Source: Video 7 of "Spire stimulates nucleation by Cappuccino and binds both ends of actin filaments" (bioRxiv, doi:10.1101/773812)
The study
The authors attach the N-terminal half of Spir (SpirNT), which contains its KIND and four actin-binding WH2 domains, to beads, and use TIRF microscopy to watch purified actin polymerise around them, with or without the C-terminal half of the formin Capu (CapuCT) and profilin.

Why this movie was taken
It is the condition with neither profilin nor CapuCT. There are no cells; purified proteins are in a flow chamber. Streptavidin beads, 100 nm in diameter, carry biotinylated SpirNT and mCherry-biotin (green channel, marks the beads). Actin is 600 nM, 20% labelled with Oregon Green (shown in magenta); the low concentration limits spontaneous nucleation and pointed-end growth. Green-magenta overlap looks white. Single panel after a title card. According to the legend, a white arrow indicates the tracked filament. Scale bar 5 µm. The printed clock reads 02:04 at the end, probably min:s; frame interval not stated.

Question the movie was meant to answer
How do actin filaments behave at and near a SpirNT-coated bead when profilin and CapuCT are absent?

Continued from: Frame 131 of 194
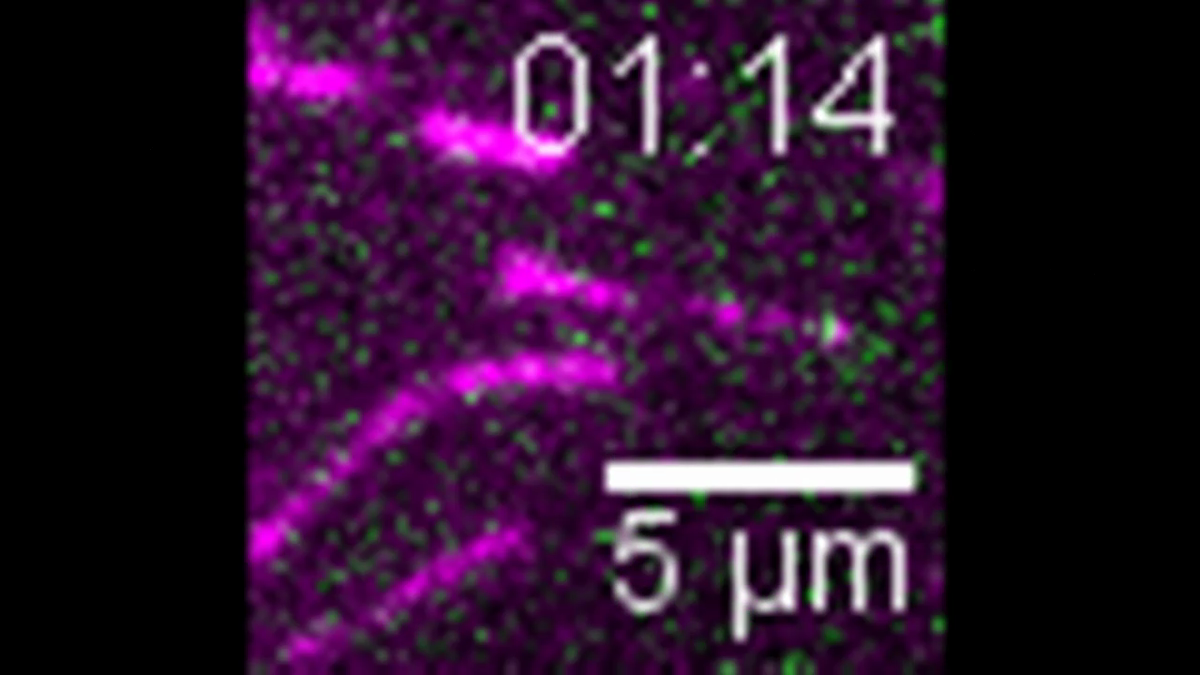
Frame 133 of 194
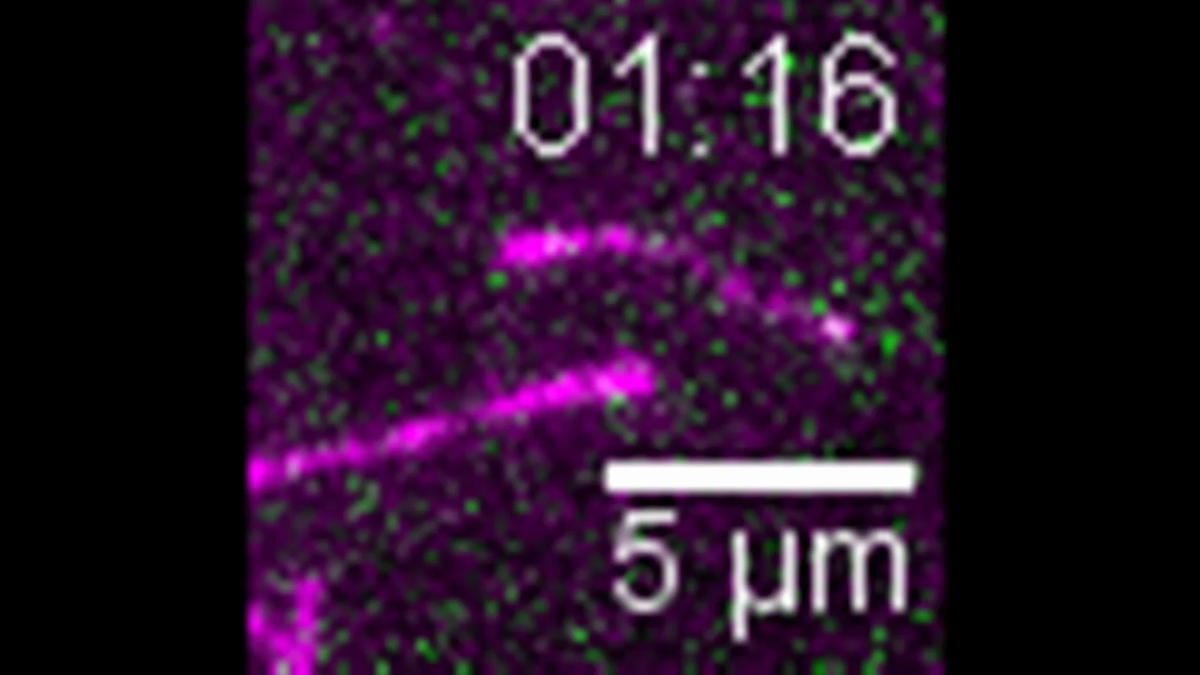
The tethered filament bows in the middle while SpirNT's bead keeps hold of its end, a bending that thermal motion can explain in a semiflexible polymer. Over 2 s the bead stays put and the tip moves only about 0.3 µm, but the middle shifts by roughly 0.8 µm, so the outer part now turns about 30° from the bead-proximal segment. The mCherry spot overlaps the actin clearly at the pivot.

The dim stretch beyond the inner patch, almost a gap at 1:14, now carries faint continuous signal through the bend. It was therefore probably sparse label or a lifted segment, giving no sign of severing by SpirNT.

The contour is about 5.9 µm, with patches still near 1.8 and 3.9 µm. The expected 0.1 µm gain is too small to resolve.

A curved neighbour straightens and another leaves view, consistent with untethered filaments diffusing. None touches the growing tip.

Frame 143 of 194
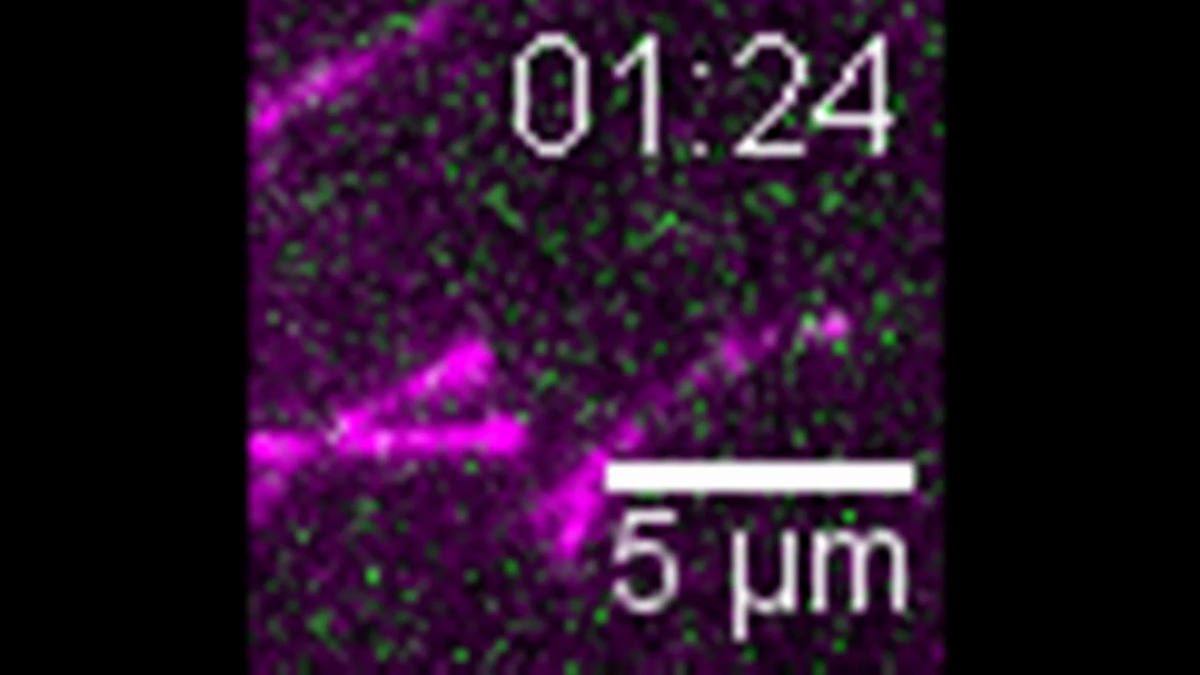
SpirNT's bead keeps its end of the filament through two more encounters with neighbours and a large swing, and none of them visibly breaks or dislodges it. At 1:18 a neighbour's curved end meets the filament's side about 4.3 µm from the bead. The T-junction resembles a branch, but the filaments are clearly apart by 1:21, so this was probably a brief contact or overlap. At 1:23 another filament meets the tip region at a sharp corner and is gone a second later, again without annealing.

The outer part first bends one way, then sweeps about 6 µm the other way between 1:21 and 1:24, while the bead stays in place, as expected of a semiflexible polymer tethered at one end. This is the widest swing so far.

The contour reaches about 6 µm, close to its earlier growth rate, although part now lies beside the scale bar. The patches remain about 1.8 and 3.9 µm from the bead where they can be followed, so the added length still fits assembly at a free barbed end.

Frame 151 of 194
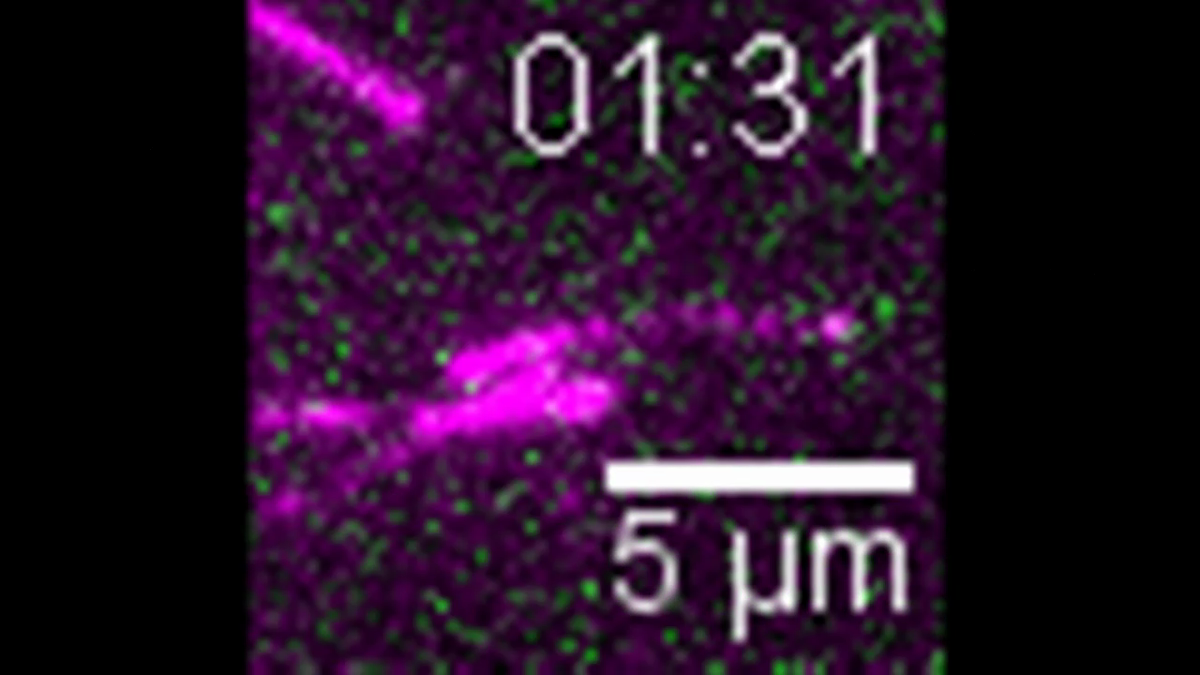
SpirNT's bead still holds its end of the filament while the free barbed end probably keeps adding actin. Between 1:24 and 1:26 the tip sweeps nearly 5 µm, then the filament flexes by smaller amounts, with the bead spot fixed at the pivot. The contour reaches about 6.7 µm, near the length expected from the earlier rate, and the inner patches stay about 1.8 and 3.9 µm from the bead.

The outermost 2 µm or so is now consistently brighter than the bead-proximal part. Older actin, held in the TIRF field, may have bleached while newer subunits are fresh, which would fit tip growth. Side-by-side bundling or an annealed piece could also brighten it, but length shows no sudden jump.

The neighbours close into one thick line by 1:27, then partly separate by 1:29, suggesting transient alignment. At 1:31 they lie against the bright tip segment; this could be overlap or early bundling, and annealing is not shown.

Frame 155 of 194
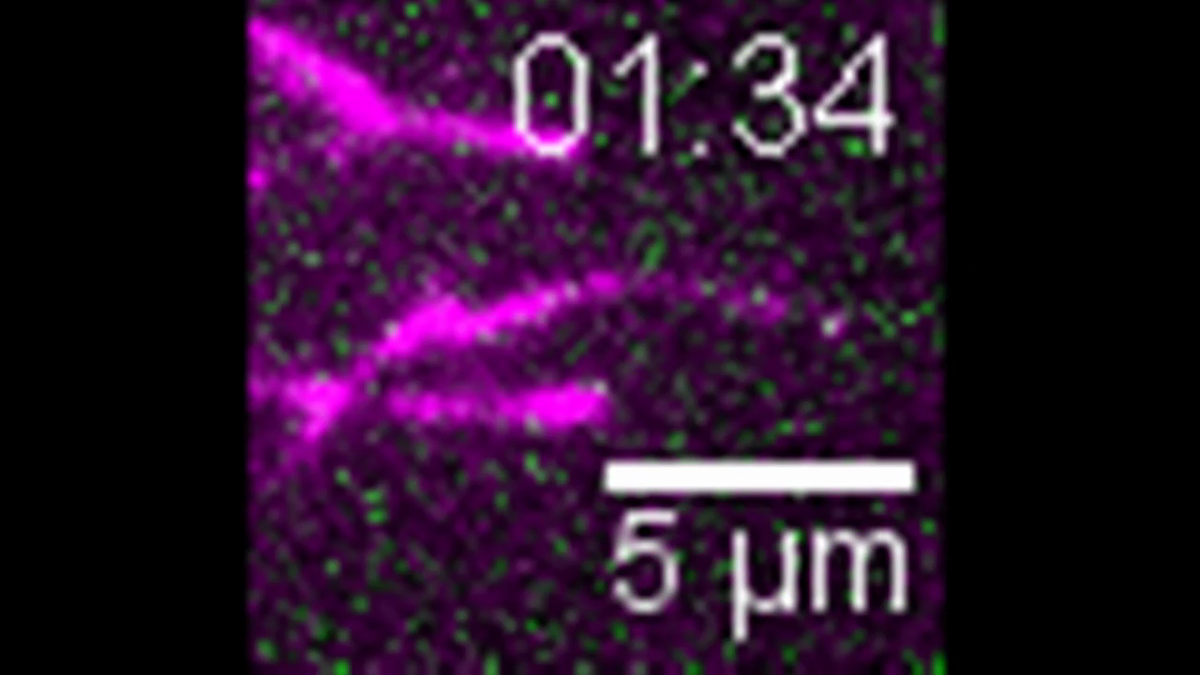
The tethered filament's free end now lines up with a neighbouring filament while SpirNT's bead keeps its place at the other end. At 1:32 one neighbour lies just beneath the tip segment, ending about 6 µm from the bead, while its former companion splays away, so the thick line seen earlier was at least partly separable filaments and not a stable bundle. By 1:34 the neighbour and tip form one near-continuous line about 9 µm long, thickest some 6.5–7 µm from the bead, where the tip is expected. That thickening favours a short side-by-side overlap over end-to-end annealing, but cannot exclude annealing; whether the two stay joined will decide.

The line is longer than subunit addition could make it in 3 s (about 0.15 µm at the earlier rate), so the extra length is not tip growth. The inner filament dims at 1:32 and partly returns, probably through a depth change, and its landmark is too faint to measure growth.

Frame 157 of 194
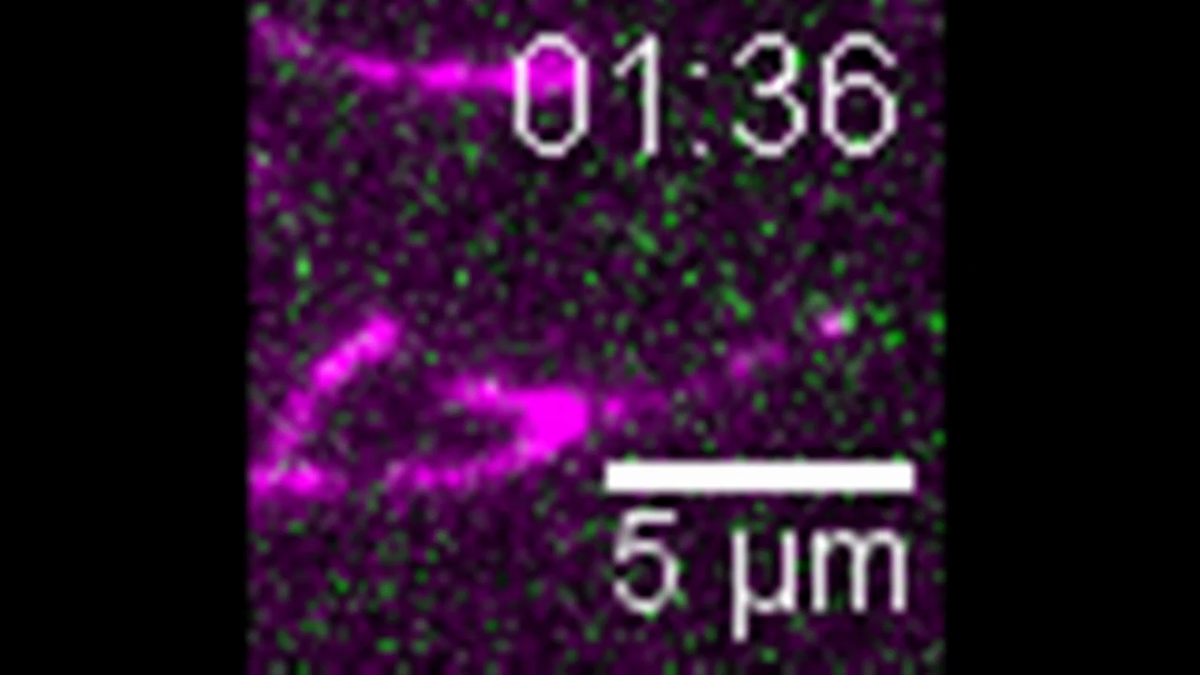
The tethered filament has come away from the neighbour it lined up with at 1:34, so that near-continuous 9 µm line was an overlap of two filaments and not annealing. By 1:36 the neighbour's end lies more than a micrometre from what is probably the tethered tip. A true end-to-end joint would rarely break within 2 s.

A second neighbour now meets the filament about 4.5 µm from the bead, making a bright fork. Its arms would need too tight a bend for one filament, so crossing is likelier, with the upper arm probably the tethered filament's own outer end; early bundling cannot be excluded.

SpirNT's bead holds the other end in place, with strong mCherry overlap, while the middle sweeps about 2 µm and its curvature changes, as expected of thermal bending. On this tracing the contour is roughly 6.5 µm, compatible with continued barbed-end growth, but the overlap hides any gain over 2 s. The outer landmark remains near 3.8 µm, giving no sign of insertion at the bead.

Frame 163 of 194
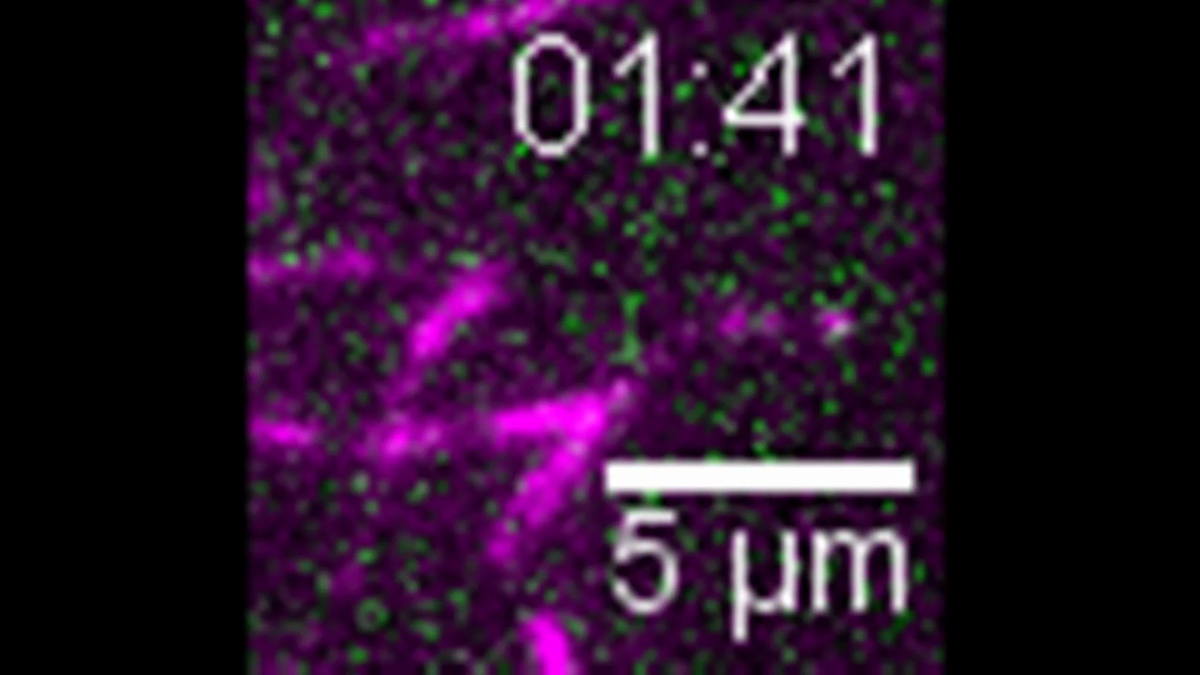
SpirNT's bead still holds its end while the tethered filament comes free of the fork and then meets the same neighbour again. At 1:37 the filament lies alone, with the neighbour about 2.5 µm away. This confirms that the fork was a crossing and its upper arm the filament's own outer end, with no annealing or lasting bundle.

That clear view gives a contour of about 6.6 µm, near the length expected from the earlier rate. The landmarks remain roughly 1.5–1.7 and 3.8 µm from the bead, so the added length again fits a free barbed end with the pointed end retained.

By 1:39 the outer segment swings alongside the neighbour without merging. By 1:41 they form a V about 4 µm from the bead, probably another brief contact, with the lower arm likely the tethered tip.

Farther away, a short filament keeps meeting the neighbour while their angle changes widely. A flexible link or repeated overlap fits this better than a rigid branch.

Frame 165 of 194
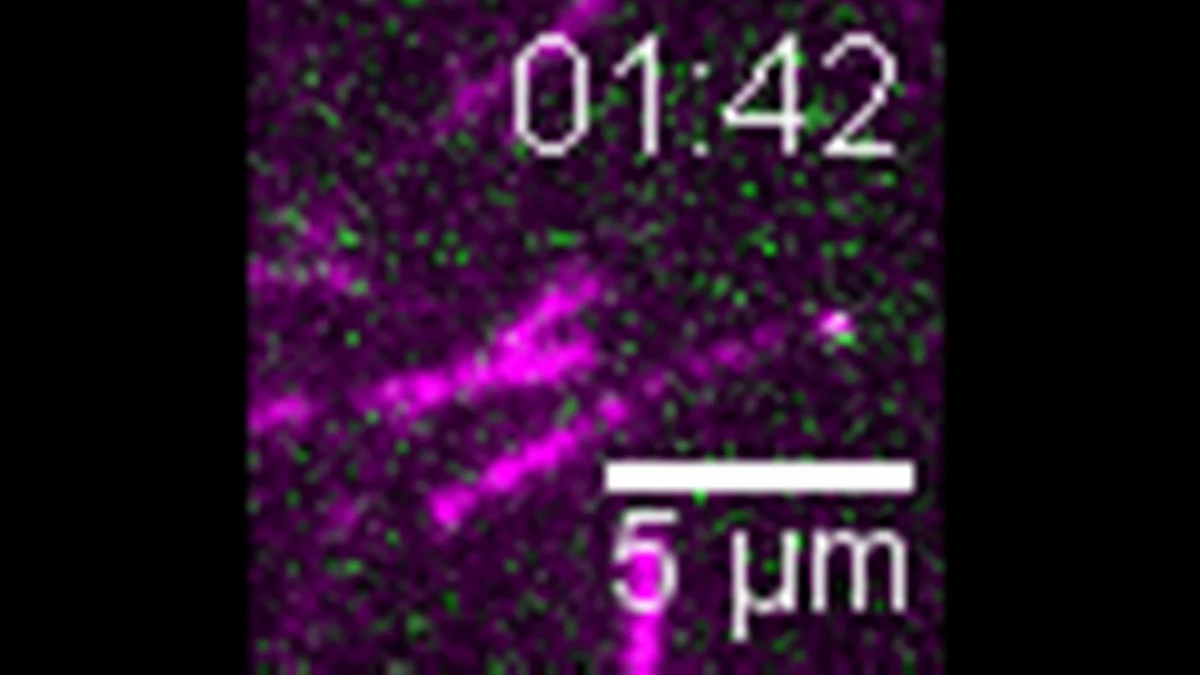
SpirNT's bead keeps its end of the filament as the outer segment separates from the neighbour. The V at 1:41 was another brief contact: by 1:42 the filament runs nearly straight from the bead to a tip that has moved about 1.2 µm, and the neighbour's end lies roughly 1 µm away. This confirms that the lower arm was the tethered tip, and again argues against annealing.

The isolated filament measures about 7.3 µm, as predicted by its earlier average rate. The outer landmark remains 3.9–4.0 µm from the bead and the fainter inner one near 1.8 µm, so the accumulated length lies distally, as expected of an open barbed end with the pointed end retained. Growth within this second is too small to resolve.

The short filament now meets the neighbour about 1.5 µm from its end, previously about 3.4 µm. That shift makes the fixed flexible link I suggested less likely than repeated or sliding overlap.

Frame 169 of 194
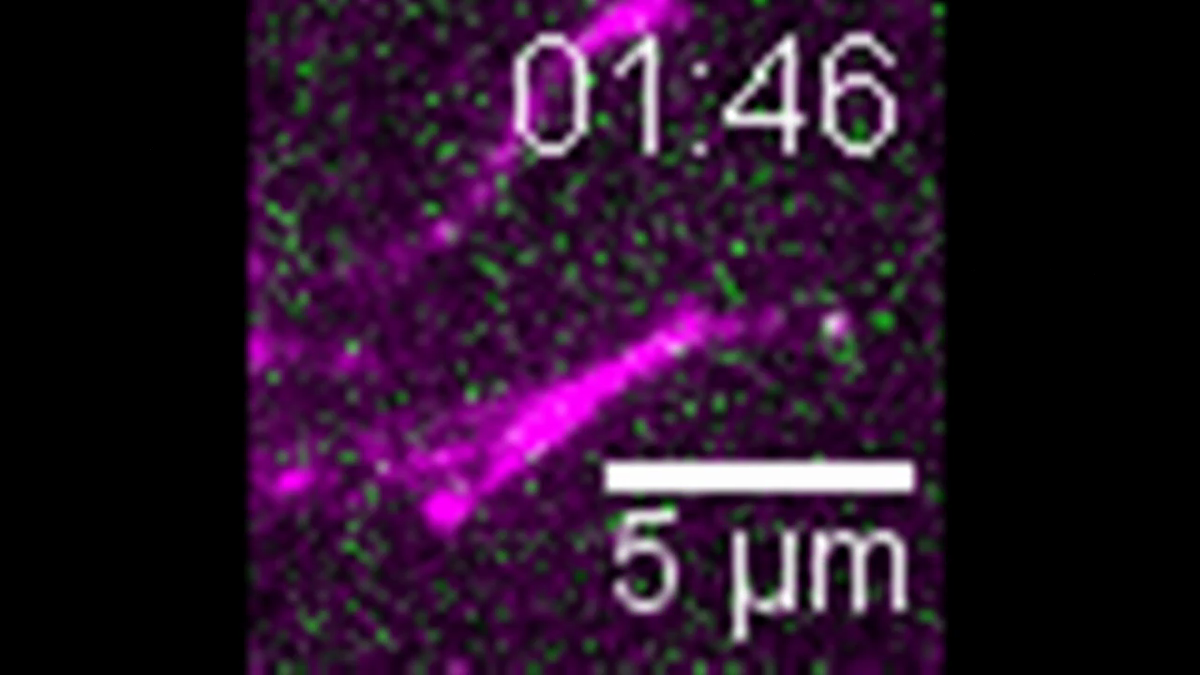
SpirNT's bead keeps its end while a neighbour probably aligns side by side with the tethered filament. At 1:44 the distal part becomes thick and bright, and the line runs about 8 µm from the bead. By 1:46 it ends near 7.4 µm. A 1 µm gain in about 2 s is far faster than subunit addition, and it does not last, so a second filament probably overlapped the tip and projected past it; brief annealing is less likely.

At 1:46 the strong actin signal starts only about 2.2 µm from the bead and continues toward a bright spot at the probable tip, while a dimmer strand splays away near that end. This fits the horizontal neighbour of 1:44 swinging in to lie along the filament. With no bundling protein listed, the contact is probably temporary.

The overlap hides the outer landmark, so the 7.4 µm contour is compatible with continued barbed-end growth but does not test it. The bead-proximal segment remains dim and attached, with no visible severing.

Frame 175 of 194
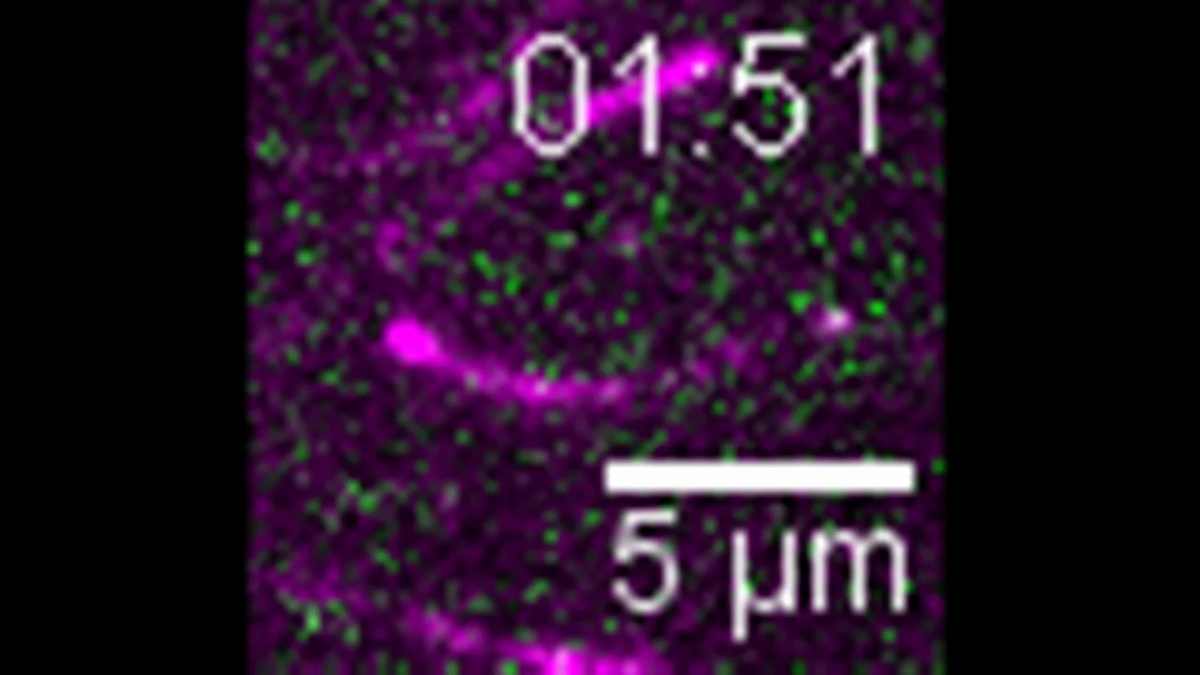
The tethered filament sheds its neighbours while SpirNT's bead keeps its end, so the thick line at 1:46 was a temporary overlap and not a lasting bundle. By 1:47 one neighbour lies clear above it, while another still meets the outer segment in a fork. By 1:49 that fork has opened, with the nearest filament about 1–2 µm away. Repeated separation fits the absence of any listed crosslinker.

Now isolated, the filament bends into a shallow arc and its tip swings about 2.3 µm between 1:49 and 1:51, with the mCherry spot fixed at the pivot. Its contour is about 7.8 µm, near the value expected from its earlier average rate, which supports continued assembly at a free barbed end.

A bright spot stays near the tip as it swings. Newly added, less bleached actin, a tip closer to the glass, or a short attached filament could explain it. The bead-proximal stretch is dim but continuous, and its landmarks, though faint, still lie about 1.7 and 3.9 µm from the bead. That gives no sign of severing and places the added length beyond them, as before.

